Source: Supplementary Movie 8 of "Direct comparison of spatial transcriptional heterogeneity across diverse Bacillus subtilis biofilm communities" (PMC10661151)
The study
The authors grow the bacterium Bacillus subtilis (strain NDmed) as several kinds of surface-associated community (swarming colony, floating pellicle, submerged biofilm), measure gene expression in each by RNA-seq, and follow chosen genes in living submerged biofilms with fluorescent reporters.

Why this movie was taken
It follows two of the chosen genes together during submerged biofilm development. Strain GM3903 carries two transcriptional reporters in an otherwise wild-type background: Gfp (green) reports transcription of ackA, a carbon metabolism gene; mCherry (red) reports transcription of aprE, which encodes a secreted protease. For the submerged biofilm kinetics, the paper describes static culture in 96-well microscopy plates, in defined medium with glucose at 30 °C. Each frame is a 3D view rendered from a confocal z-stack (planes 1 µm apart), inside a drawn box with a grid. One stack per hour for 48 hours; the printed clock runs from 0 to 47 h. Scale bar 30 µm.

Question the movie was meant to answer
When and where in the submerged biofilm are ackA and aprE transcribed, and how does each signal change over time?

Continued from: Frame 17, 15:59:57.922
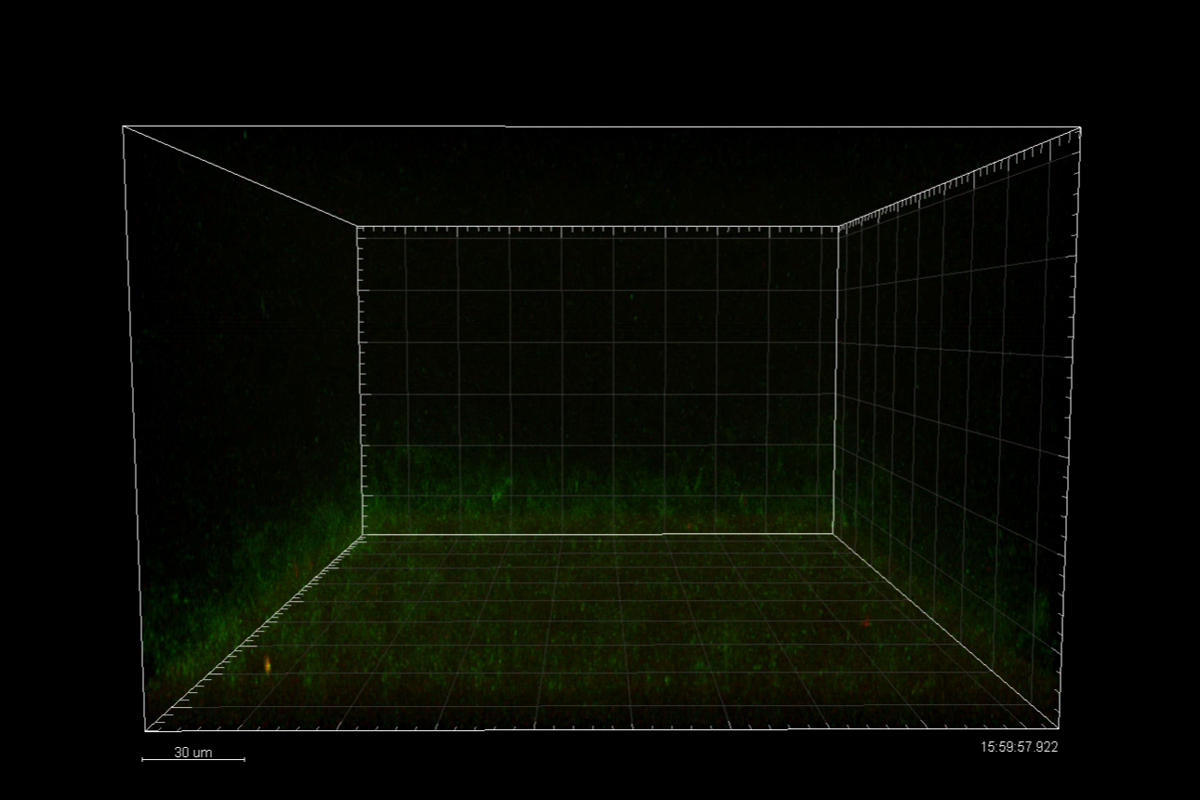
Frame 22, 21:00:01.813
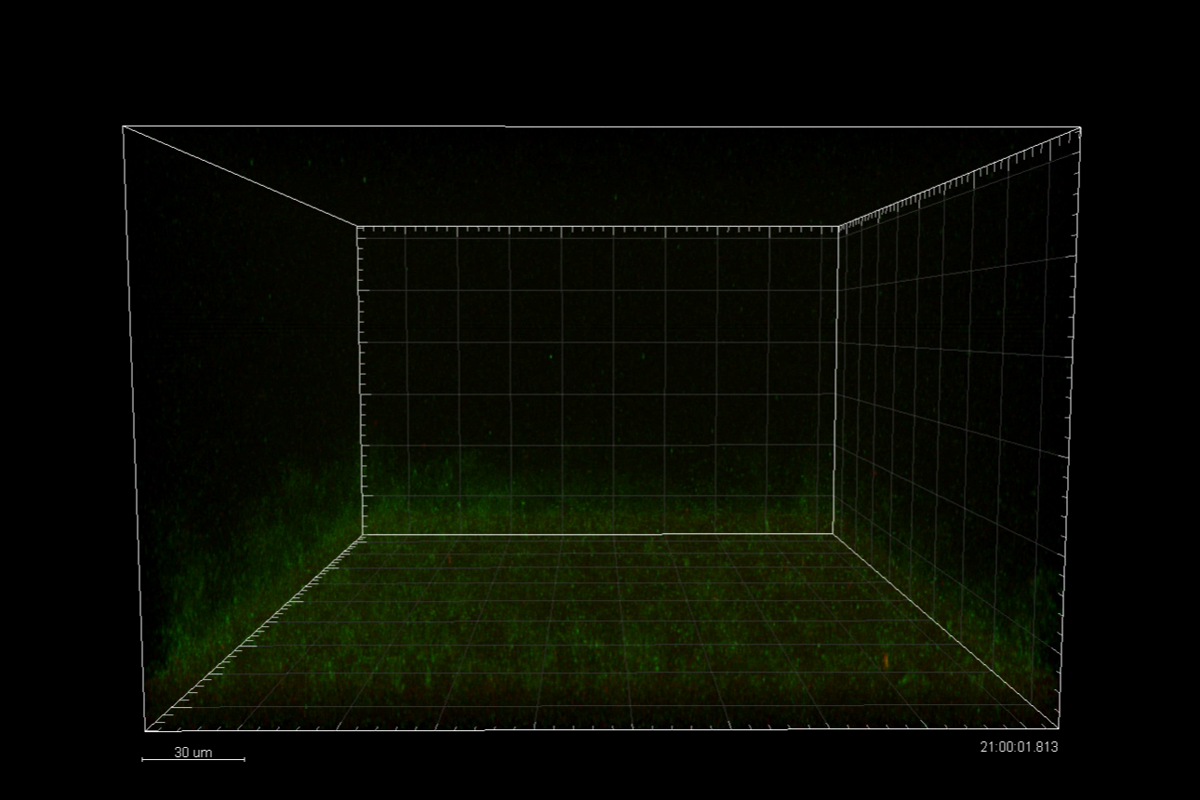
The community's ackA-derived signal creeps upward, with aprE still not induced strongly across the population. ackA-expressing cells form a finely speckled layer that becomes more continuous, and its Gfp rises slowly from 16 to 20 h and then jumps at 21 h to the highest level over the base so far. Continued ackA transcription in a denser layer would fit. The jump coincides with the largest shift of the layer relative to the imaged field, about 80 µm, so it may partly reflect a denser stretch coming into view.

The diffuse mCherry signal at the base also rises slowly, continuing a gradual increase since about 10 h. Very weak aprE expression throughout the layer would fit, but without resolved cells accumulating autofluorescence would too.

The doubly bright object from 16 h appears to be one persistent body: it moves along the base in the same direction every hour, in steps from several to about 80 µm. A second mCherry object moves the same way between 16 and 17 h, then is no longer visible. The Gfp texture of the whole layer shifts with the doubly bright body, so cells keep their arrangement while the layer slides or, more simply, the field drifts. Earlier patch mismatches need not mean weak anchoring. Neither object shows aprE induction spreading to neighbouring cells.

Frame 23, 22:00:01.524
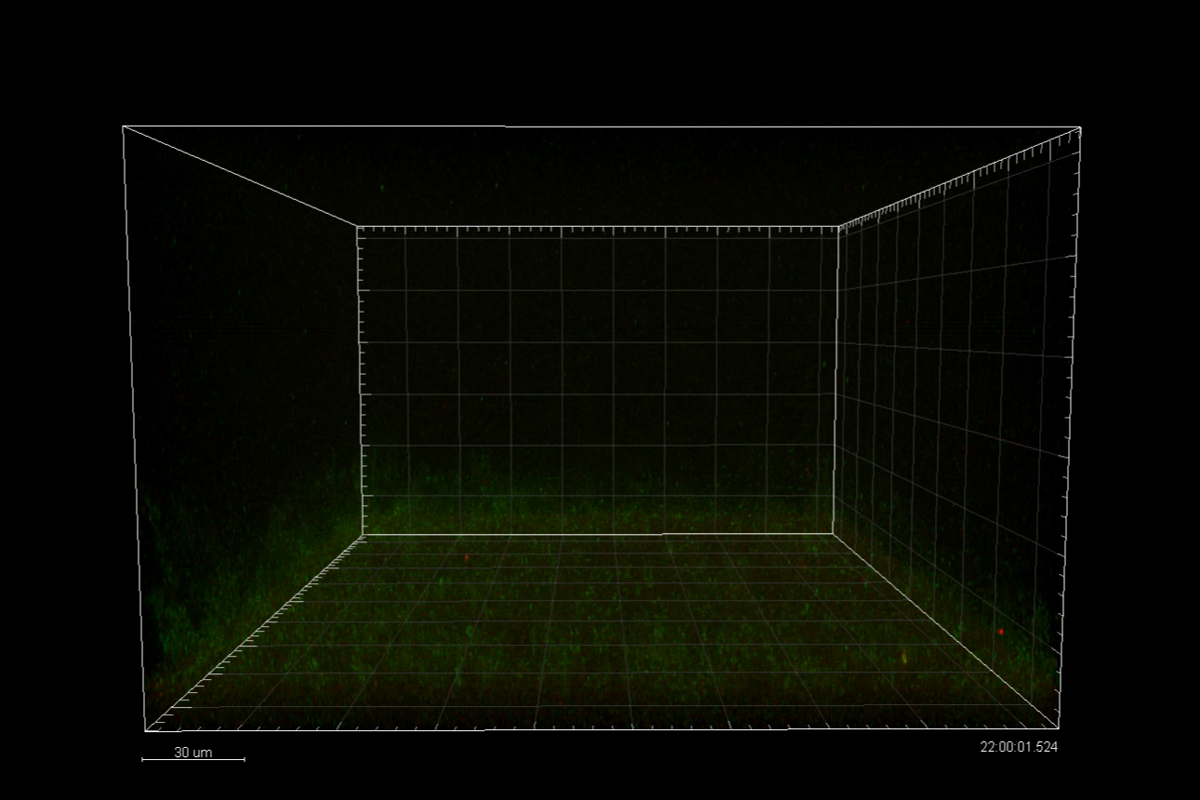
The community's ackA-derived signal drops back from its 21 h high, while a few isolated bodies become strongly mCherry-positive in or beside the layer. ackA-expressing cells still form the same finely speckled layer, and its Gfp returns to about the level of 19 to 20 h. Stable Gfp should not fall this fast through reduced transcription alone, so the change may include dilution, cell loss or a different stretch of layer in view; a lasting shut-off of ackA is not shown.

One compact mCherry body near the back of the base was just visible at 21 h and is now brighter. It has moved about 6 µm in the same direction as the doubly bright body, and the Gfp texture has shifted by the same distance. That shows a shared shift of layer or field, and suggests this body is held in the layer. It could be an early aprE-expressing cell accumulating mCherry, although a better position in the confocal planes could also brighten it. A second intense mCherry spot at the edge of the layer has no clear predecessor, so it may have drifted in. The basal mCherry haze does not rise over this hour, so strong aprE induction remains, at most, limited to rare cells.

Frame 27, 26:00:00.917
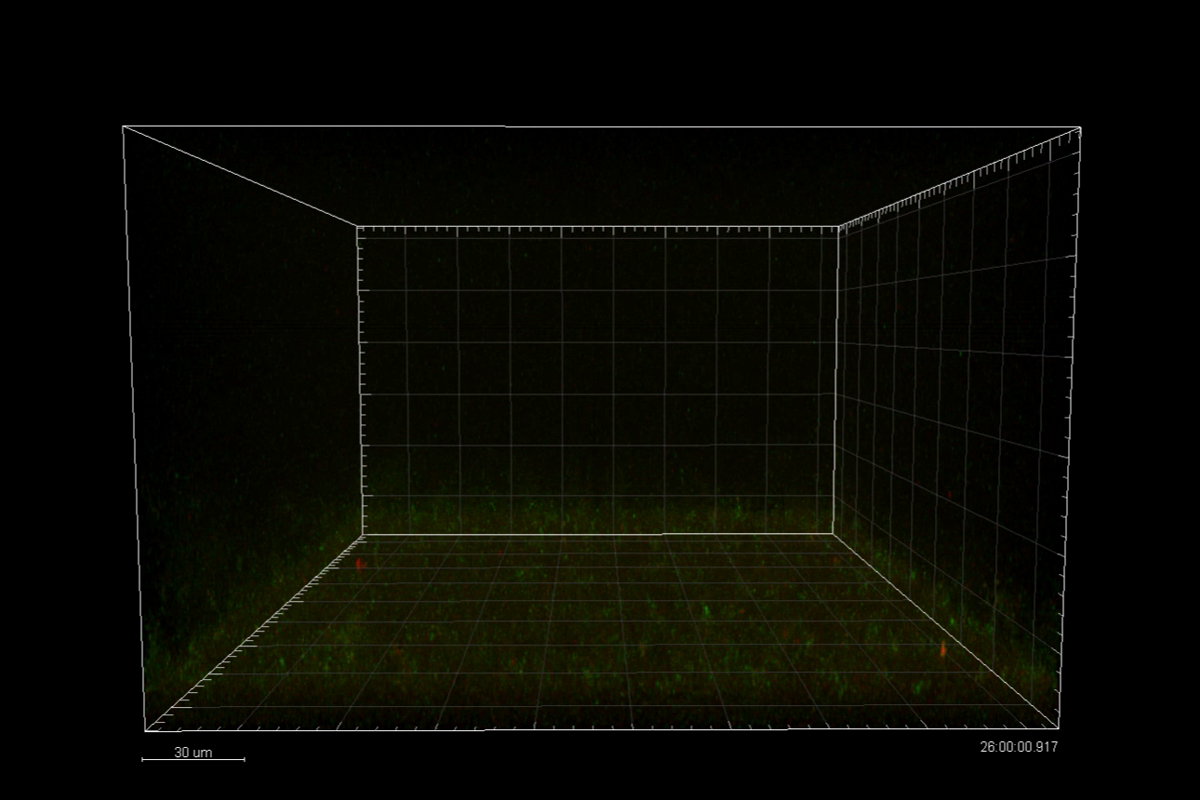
The community's ackA-derived signal is now fading. Gfp weakens over these four hours across the layer and in the taller growth above its edges, and the lawn thins to scattered positive cells. The layer falls below its level at any time since about 14 h, so this fits reduced ackA transcription, perhaps as glucose runs low and CcpA activation weakens; CodY, which also activates ackA (PMC3463425), could contribute if amino acids run short. Stable Gfp would still need dilution, breakdown or cell loss to fall, and dispersal could contribute. A few brighter cells suggest uneven shutdown.

mCherry-positive bodies are more convincing than before, though still rare. An irregular cluster several micrometres across sits in nearly the same place at 25 and 26 h, consistent with a small resident group transcribing aprE. The doubly bright body persists too, moving only a few micrometres an hour and now dominated by mCherry. The back-of-base body that moved with the layer at 22 h cannot be followed reliably.

The weak mCherry signal across the layer keeps rising in its own right while Gfp falls, so it is not merely unmasked. It could be low aprE transcription beginning in most cells, or accumulating autofluorescence.

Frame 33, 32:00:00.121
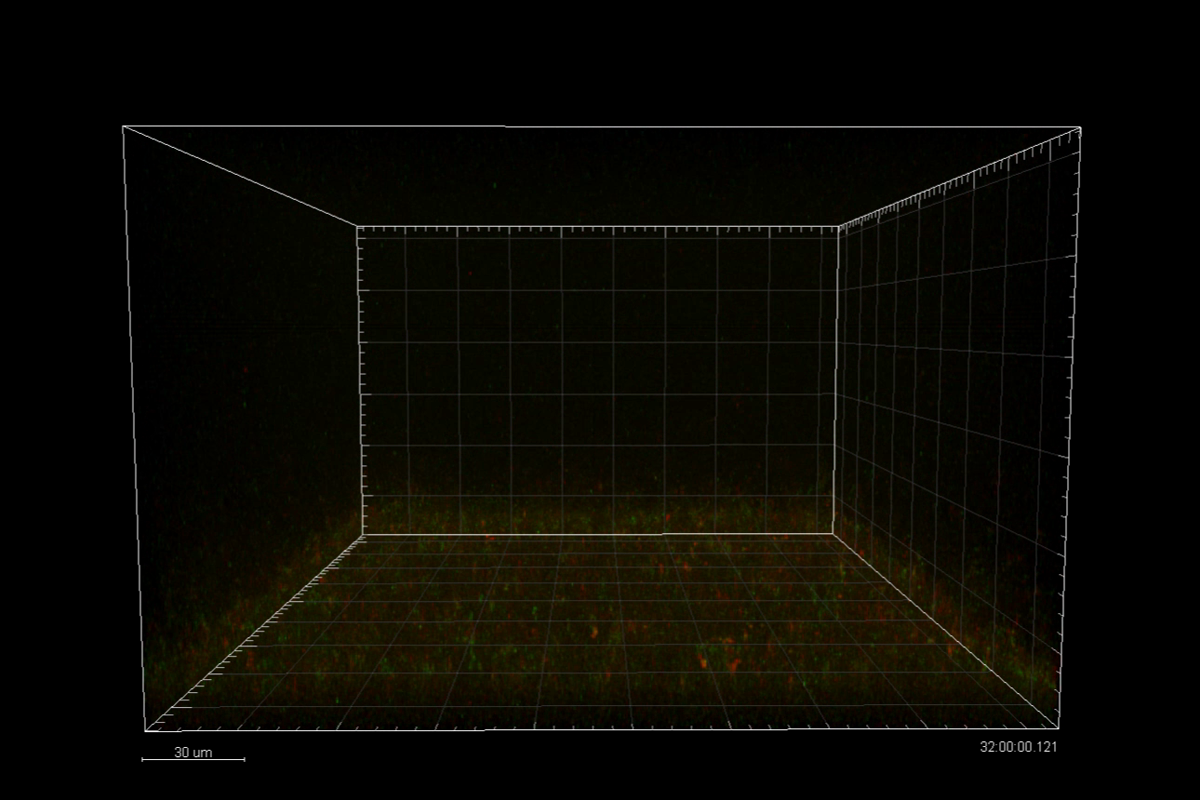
The community is now switching on aprE in a scattered subset of cells while its ackA-derived signal keeps fading. A few extra mCherry-positive specks appear at 27 to 28 h. By 30 h they dot the whole layer, and by 32 h they are more numerous, including in the growth above its edges. This sustained, distributed rise is hard to explain by debris and supersedes my "rare cells" reading. Some positives now stay put: one body holds its place from 28 to 29 h, and the doubly bright body barely moves from 26 to 31 h.

Spo0A and DegU activity probably relieves aprE repression as nutrients run down, though neither is measured here. Most cells remain weak or negative, fitting the uneven induction known in other work. Orderless scatter suggests cell-to-cell variation more than one local gradient. Several positives, including a cluster on the base at 32 h, show both signals. Retained Gfp could explain this, so these cells may have passed from ackA to aprE expression rather than transcribing both.

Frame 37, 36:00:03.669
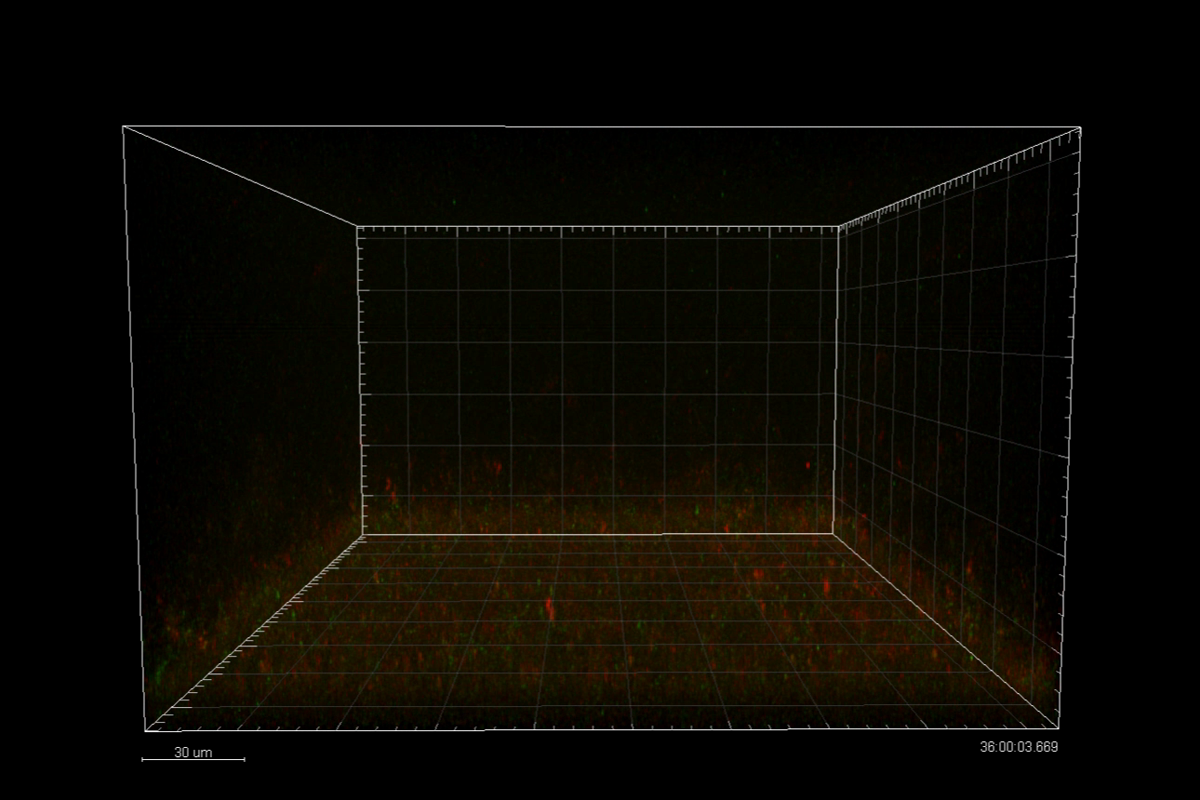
The community's balance is tipping from ackA-derived Gfp toward aprE: by 36 h mCherry-positive cells are denser throughout the layer and extend higher into the looser growth above its edges. Gfp holds or rises slightly at 33 h, then fades by 36 h, leaving scattered Gfp-positive cells. mCherry rises in its own right, both as additional distinct positives and as a steady gain in the weak signal between them. aprE induction therefore looks broader than a sparse subset though still very uneven, with the reservation that autofluorescence could add to the weak part. In other B. subtilis biofilms, cells reporting another exoprotease gene, bpr, split into low and high expressers as the biofilm matures (PMC3917226), which resembles this. Secreted subtilisin would probably supply peptides to neighbours as well as producers.

Some aprE-expressing groups are resident. One compact cluster appears at 33 h and holds its place through 36 h, and the doubly bright body at the layer's edge also stays put. Positions across the layer now shift by no more than a few micrometres an hour, unlike the long shared displacements before about 22 h. The doubly positive cluster at 32 h cannot be followed, so it does not show cells passing from ackA to aprE. Many single-signal cells remain, consistent with divided roles or staggered switching.

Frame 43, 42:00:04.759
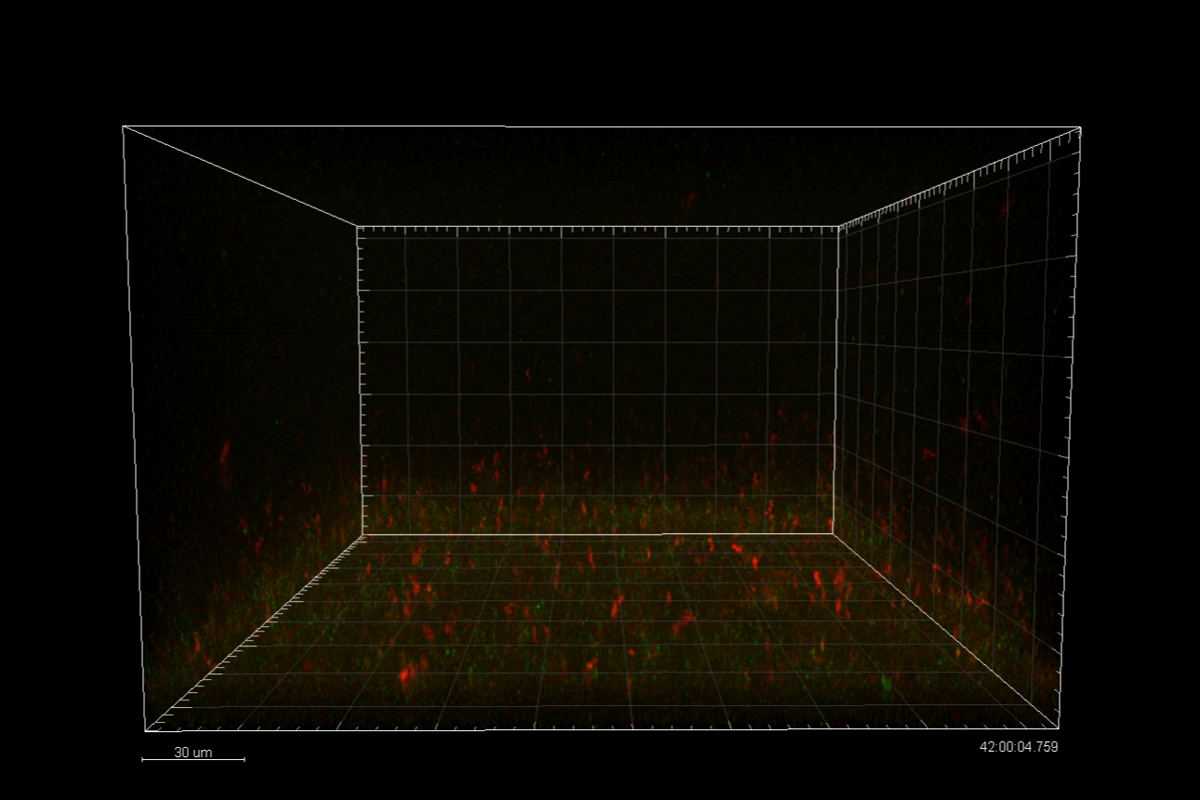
The community is now dividing into strong and weak aprE expressers. Intense mCherry-positive cells become steadily more common from 36 to 41 h, then jump at 42 h, singly and in small groups, both on the base and in the looser growth above. The weak mCherry signal between them, which had risen until about 36 h, levels off, so the further gain lies mainly in a subset. A feedback-driven switch under Spo0A and DegU control would fit, and slow or halted division would let stable mCherry build up in producers. In other work a high exoprotease-expressing subset also grows as B. subtilis biofilms mature (PMC3917226).

Gfp stops fading at about 36 h and creeps up by 42 h, with scattered positives mostly separate from the brightest mCherry cells. Low ackA transcription in a layer that is still gaining cells could explain this, as could accumulating autofluorescence.

Most bright groups cannot be matched between hours, and a few aprE-positive bodies are now well above the layer. The doubly bright body at the layer's edge stays within a few micrometres throughout, so field drift does not explain these changes: many strong expressers probably move, while others stay. The cluster resident at 36 h can still be traced, dimmer, to about 39 h.

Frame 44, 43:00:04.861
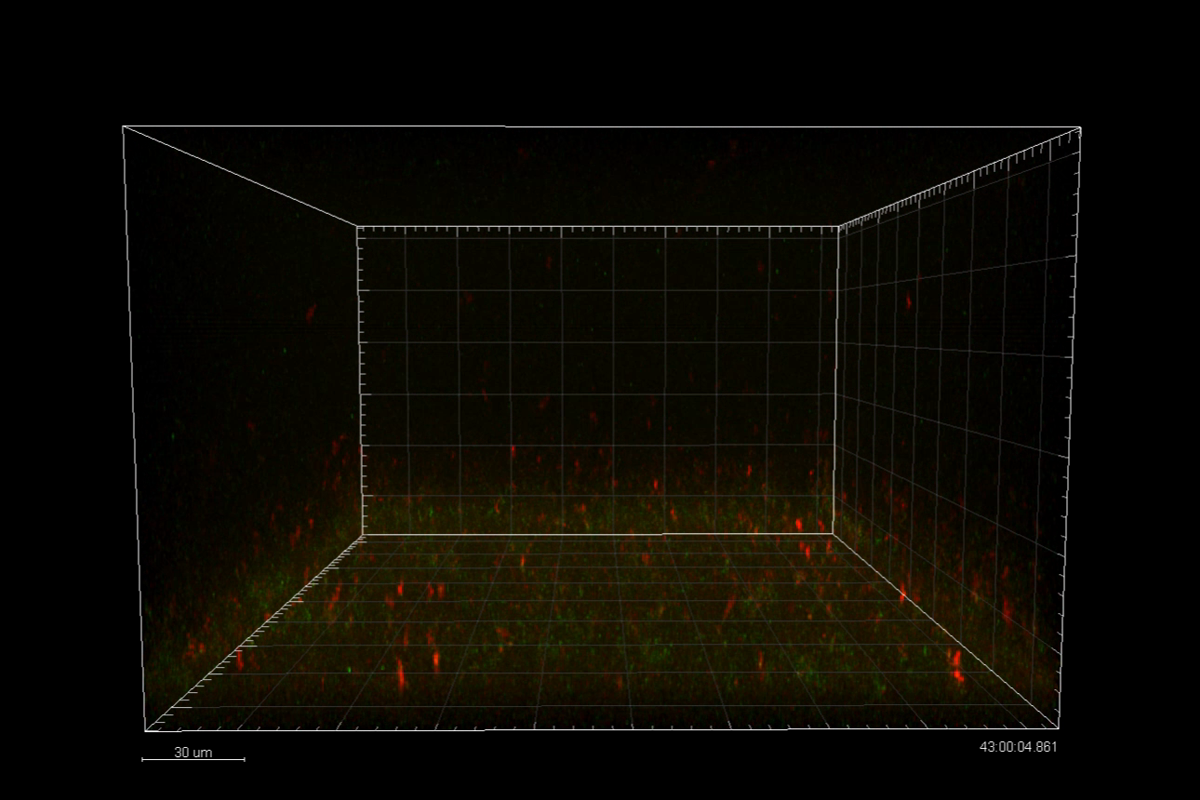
The community keeps its split between strong and weak aprE expressers, but the strong ones are redistributed rather than increasing. Several intense mCherry-positive groups on the middle and back of the base are gone within the hour, while others appear near the back corner and along one edge. Stable mCherry would not vanish that fast if transcription stopped, so these cells probably moved, detached or, less likely, lysed. One bright group toward the front of the base lies in nearly the same place at both times, so some producers may be held in the layer.

More faint mCherry-positive bodies now sit well above the layer, consistent with aprE-expressing cells or short chains dispersing into the liquid, though one hour cannot establish a trend. Arrivals may therefore account for part of the 40 to 42 h gain I attributed to a switch.

Gfp stays low and finely scattered, so ackA-derived signal shows no clear change.

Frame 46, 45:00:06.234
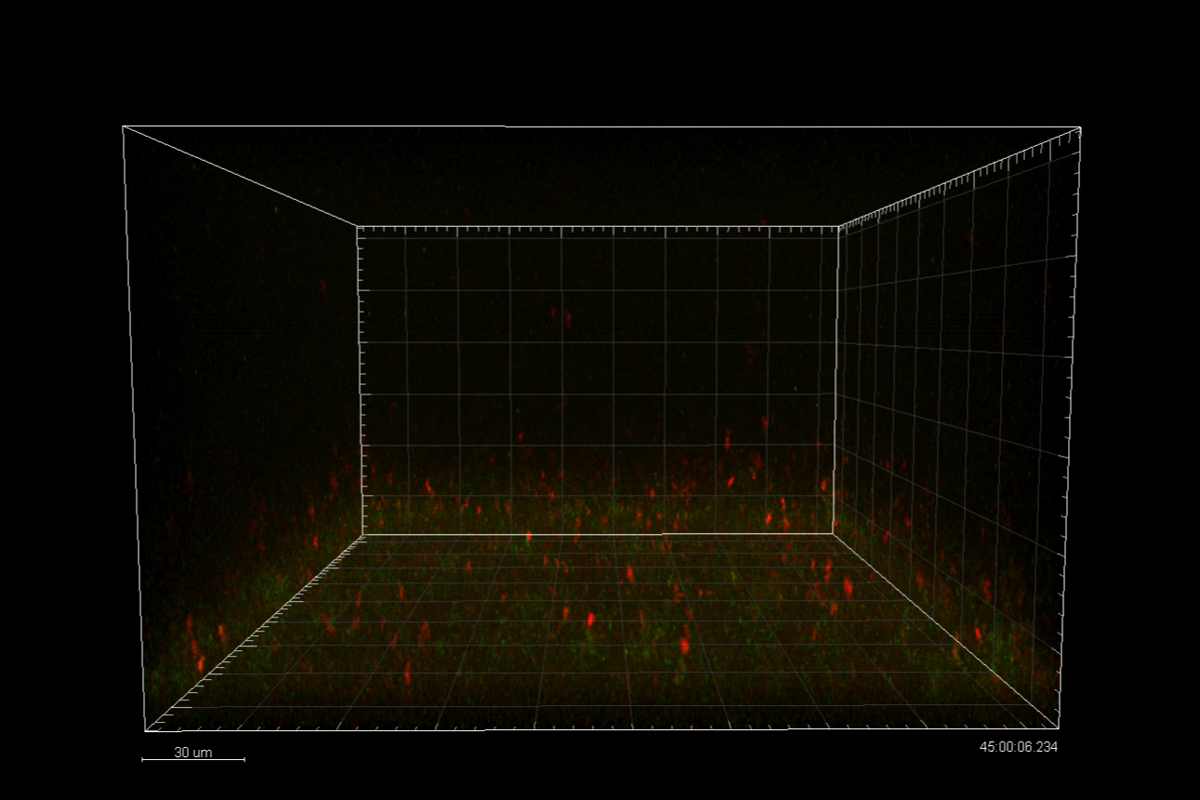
The community holds its late state, with a minority of strong aprE expressers scattered among weak ones and no sustained change in their number over two hours. Intense mCherry-positive bodies are fewer at 44 h and numerous again at 45 h, so the change reflects turnover of positions more than a new wave of induction. The bright group near the front corner is gone by 44 h, while several equally bright bodies appear mid-base by 45 h. They probably arrived by movement, though rapid local mCherry accumulation cannot be excluded.

Some producers do stay: a group toward the front of the base persists from 43 to 45 h, becoming less intense, and another near the side of the layer remains from 44 to 45 h. Both shift only a few micrometres, so anchored and mobile aprE-expressing cells probably coexist.

mCherry-positive bodies high in the liquid are not clearly more numerous than at 43 h, so the dispersal I suggested then is not strengthening. Gfp remains low and finely scattered but edges up across the layer, too little over two hours to show that ackA transcription is resuming.

